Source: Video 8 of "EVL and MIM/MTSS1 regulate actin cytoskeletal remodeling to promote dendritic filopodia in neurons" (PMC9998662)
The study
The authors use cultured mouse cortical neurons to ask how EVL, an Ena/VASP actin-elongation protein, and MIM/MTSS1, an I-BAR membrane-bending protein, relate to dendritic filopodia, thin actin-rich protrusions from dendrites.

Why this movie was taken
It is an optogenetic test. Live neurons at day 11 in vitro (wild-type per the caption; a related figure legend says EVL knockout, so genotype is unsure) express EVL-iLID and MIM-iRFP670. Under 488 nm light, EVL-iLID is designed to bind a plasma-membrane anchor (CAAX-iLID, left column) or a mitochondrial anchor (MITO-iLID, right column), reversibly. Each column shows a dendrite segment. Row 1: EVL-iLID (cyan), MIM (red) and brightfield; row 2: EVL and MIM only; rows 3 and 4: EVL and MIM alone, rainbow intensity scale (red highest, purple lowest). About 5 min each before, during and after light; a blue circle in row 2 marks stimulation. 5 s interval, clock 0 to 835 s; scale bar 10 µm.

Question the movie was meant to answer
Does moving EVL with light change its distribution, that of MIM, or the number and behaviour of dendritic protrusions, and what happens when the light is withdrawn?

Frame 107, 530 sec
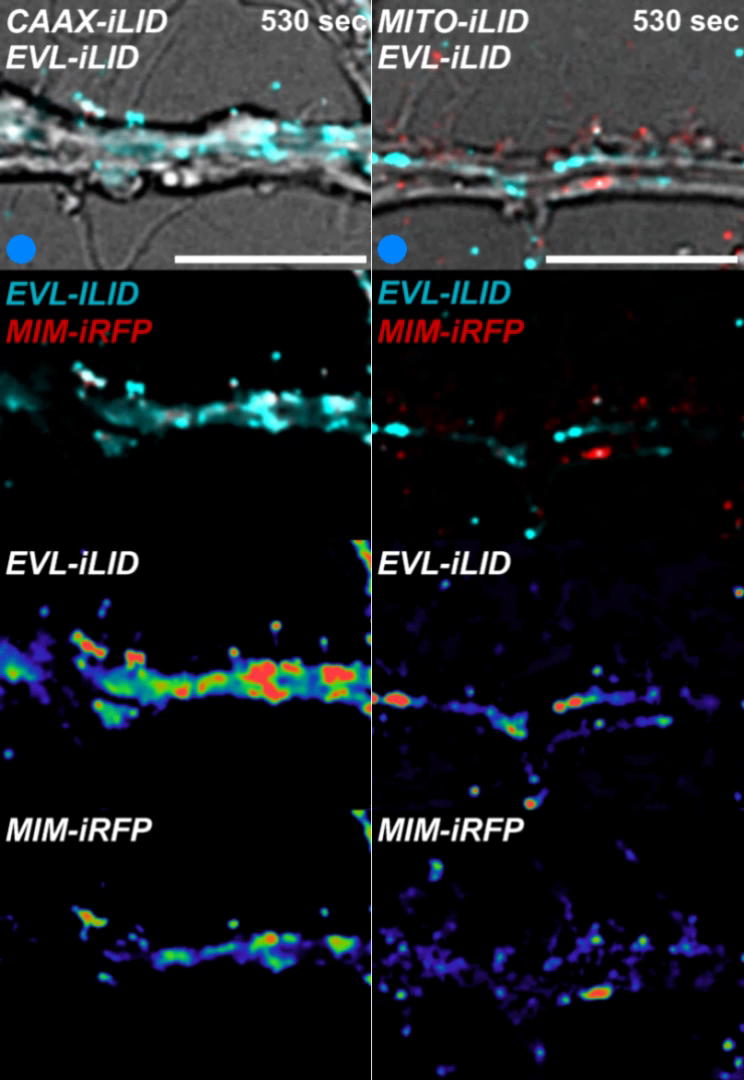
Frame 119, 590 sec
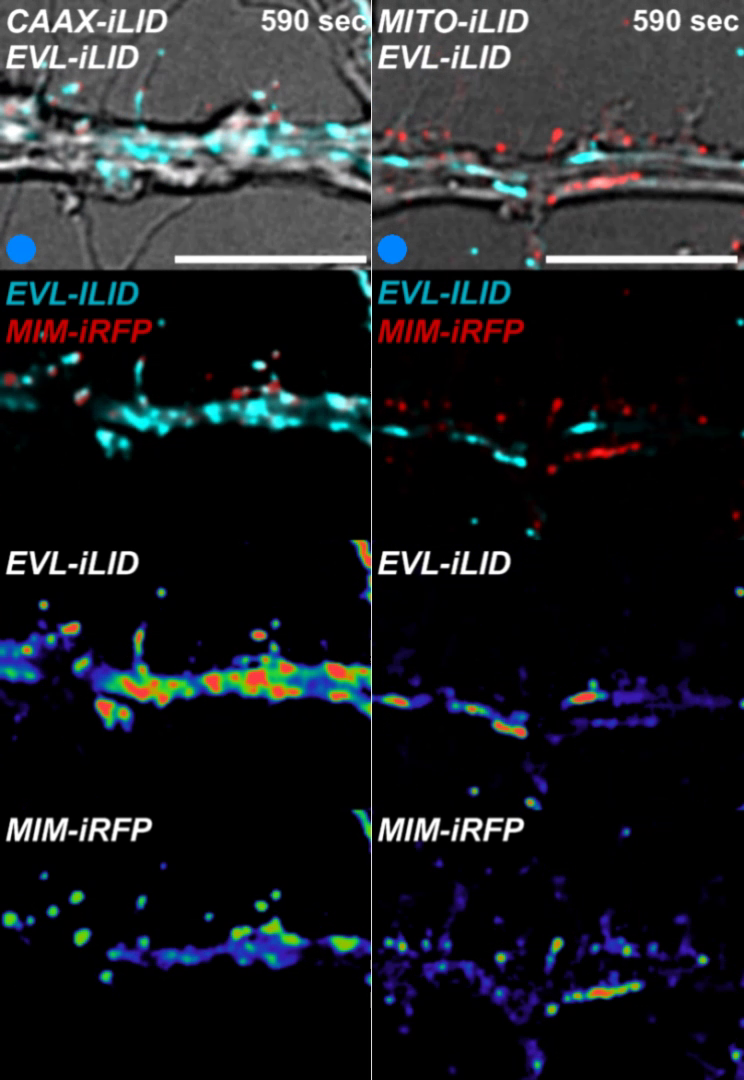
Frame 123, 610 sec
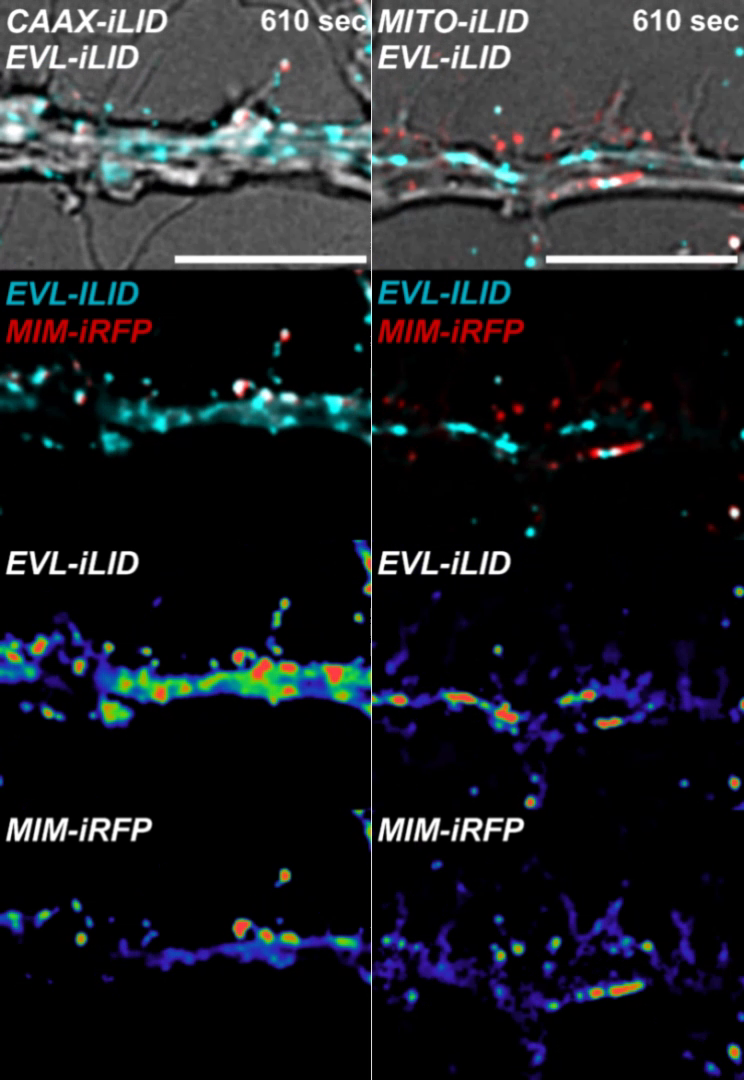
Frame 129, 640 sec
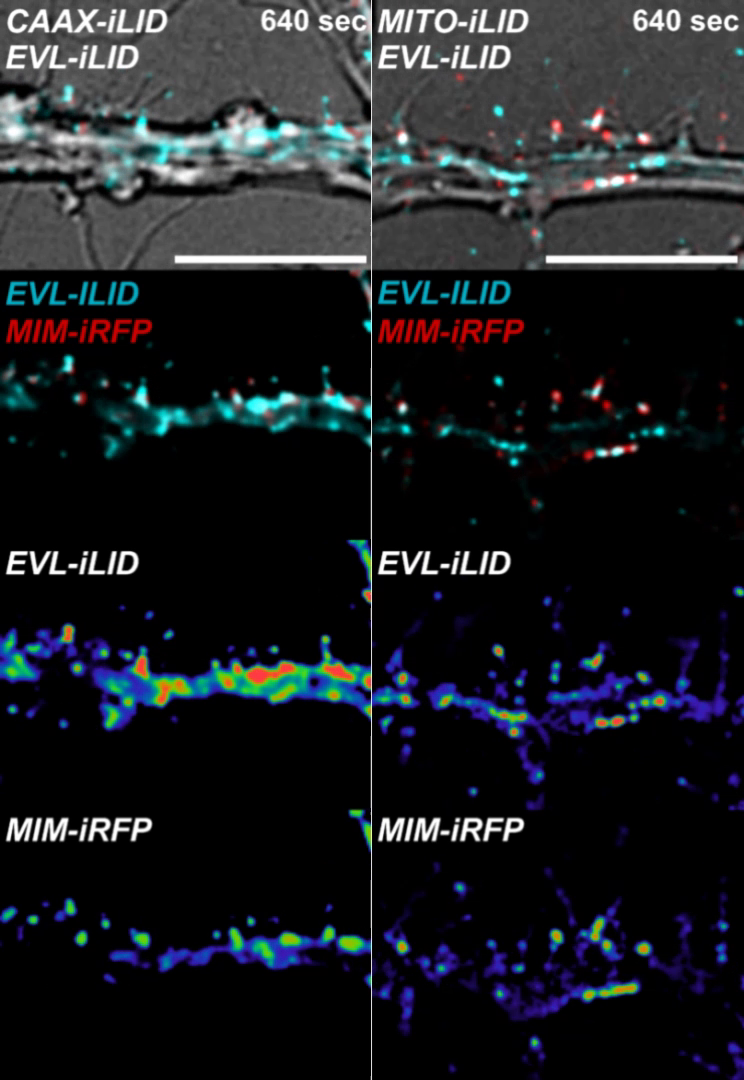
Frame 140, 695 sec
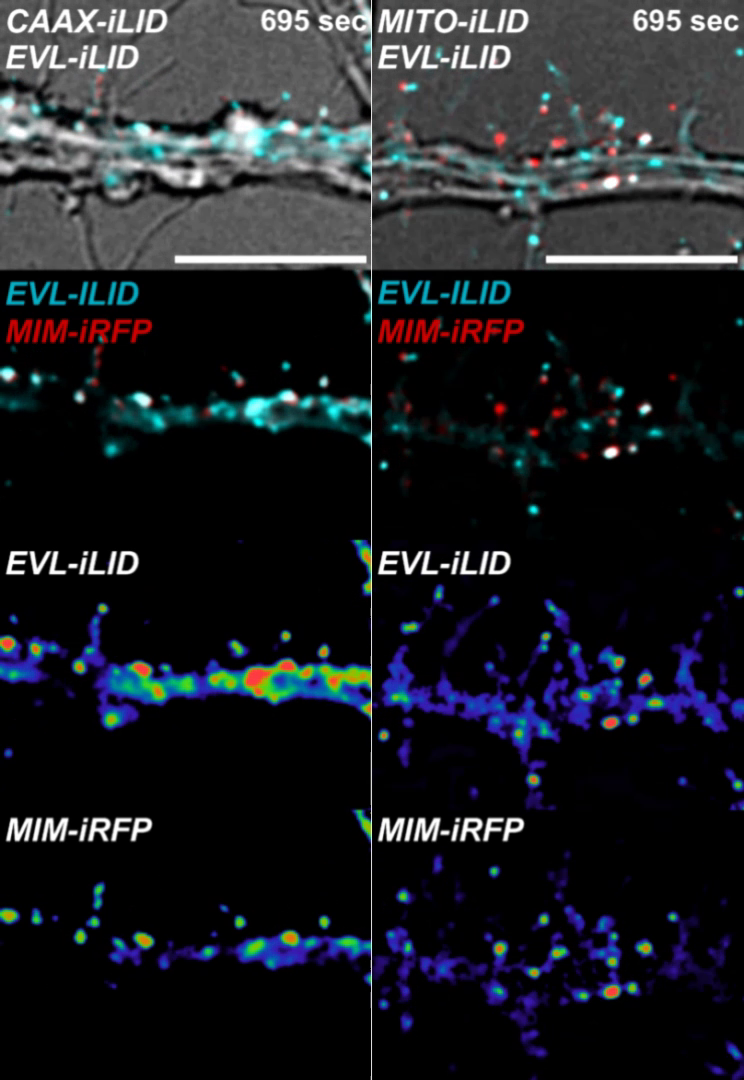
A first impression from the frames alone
MIM travels outward with EVL at the tip of an extending process, and both disappear before it collapses. Frames: a spot with both proteins advances from about 1.5 to 3.5 µm between 595 and 620 s at the end of a process visible in brightfield. The spot is gone at 625 s, and the bare process lasts about 5 s longer. An earlier paired spot moved to about 4 µm at 365-390 s. Knowledge: Ena/VASP proteins ride filopodial tips, whereas I-BAR proteins are usually discussed in initiation and membrane bending. Inference: MIM may also belong to a mobile tip complex whose loss precedes retraction.

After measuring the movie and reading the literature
Two proteins ride a filopodium tip, then vanish
In one filopodium a spot holding an actin-building and a membrane-bending protein rides outward at the growing tip, as the paper already reports, but the idea that its loss brings on collapse failed the test we could run: loss before shortening was no commoner than chance.

Dendritic filopodia grow by building actin at their tips. EVL speeds this and MIM bends membrane. The first reader saw both ride out on one filopodium, vanish, and the filopodium collapse, and proposed that loss of a shared tip complex precedes retraction.

The test this needs came out against it. In Video 7, where LifeAct marks each filopodium, MIM was below half its recent peak at 2 of 3, 4 of 6, 2 of 3 and 3 of 4 onsets of shortening across four thresholds; random times give 53-55%. The method recovers a known case, but numbers are small and come from one neuron. MIM and tip movement showed no clear cross-correlation. One hand-picked filopodium does lose MIM 15-20 s before shortening, but EVL was falling while it grew and MIM rose slightly as it shortened.

The ride itself is seen. From 590 to 615 s one spot moves from 0.8 to 3.5 µm from the dendrite, both proteins present in 6 of 6 frames, at the end of a visible shaft. Chains of five or more outward steps number 3, against 0.04 in shuffles. Only 2 of 8 chains of four or more are paired in every frame, so steady pairing is not general.

The ending differs from the description. The spot dims at 615-620 s and is gone at 625 s. The bare shaft is present in three frames, 625-635 s, looks longer than before, and swings sideways as the spot goes. That it is the same shaft is inferred. In the earlier event the shaft was bare for three frames and a spot was back at 410 s. So 1 of 2 losses led straight to disappearance.

Why the spot goes is untested. Fluorescence is TIRF, brightfield is not, so a lifting tip would go dark; I favour this at about half, but no height was measured. Flicker of tip protein, true dissolution and light-off at 600 s remain.

The source paper states and plots tip co-localisation and outward travel (Fig. 7C-E, O, Q; 8E, G; S7E-F). Fig. 7C shows MIM leaving while the tip advances. Fig. S4A finds no overall correlation of EVL tip signal with movement (rho 0.001). Filopodyan shows an ENA example that stalls or retracts at low tip signal, and one that does not follow it. What remains unreported is the joint timing, unsupported here.

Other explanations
1. True dissolution of the tip complex that permits retraction: about 15%. For: dimming before the swing; in the hand-picked Video 7 filopodium MIM peaks at frame 49, is near baseline by 52, and shortening starts at about 55-56 (15-20 s), while LifeAct still lights the tip. Against: onset counts match chance; MIM-movement cross-correlation peaks at 0.10 and 0.09 against null 0.12 and 0.09 and not at a clear lead; MIM rises a little again during shortening, and EVL falls during extension, in that same filopodium; Fig. 7C shows MIM gone while the tip advances; spot back at 410 s.
2. True loss of the proteins unrelated to retraction (tip signal flickers): about 25%. For: Fig. 3A flicker; Fig. S4A, EVL tip signal against movement over all DFs, Spearman 0.001.
3. Reversal of EVL recruitment after light-off: about 10%. For: timing; Fig. 6I tip EVL falls after light. Against: MIM is not the recruited protein; the earlier bare gap was in light.
4. The bare shaft is a neighbouring process: cannot be excluded, about 25%, overlaps with others.
5. Vesicle in a standing process: under 5%; spot and shaft end advance together.
6. Noise: under 2%; shuffles 0.04 against 3.

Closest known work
Nearest: PMC9998662 (source, opened). Same proteins, same experiment, same travel at the tip. What is left as new is only the timing of joint loss against retraction, and our test did not support it.
PMC5626553 Filopodyan (opened in passages): one ENA example filopodium in Xenopus growth cones advances with high tip ENA and stalls or retracts with low ENA; another shows no correlation. It also filters sudden jumps from filopodia moving out of focus. No MIM.
PMC11006392 Ena-TOCA-1 (opened in passages): TOCA-1 leads extension by about 2 s in a responding subset (35 of 88); with CASIN its signal disappears, one protrusion round continues, then both stop. F-BAR, not I-BAR.
PMC9579038 FMNL2-IRTKS (opened in passages): an I-BAR protein in a nascent filopodial tip complex in melanoma cells; no loss timing.
PMC6385187, PMC2682576, PMC3140970: seen in search only, not opened.

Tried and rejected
Loose spot tracker: 20 tracks, 14.7 on shuffles; dropped, with its fate counts. Strict chain test kept. First Video 7 onset test excluded the known filopodium at the panel edge, so it lacked a positive control; rerun with the edge corrected, where the known case is recovered. Both are reported; neither beats chance. At one threshold in a check the EVL tip signal ran negative against movement and within null. Video 7 values are display-scaled with drawn outlines, so only relative timing is used; its vertical scale was estimated as stretched 2.3 times. Script failures: checks. Not tested: MITO column, Video 6, z position of tips, endogenous proteins.

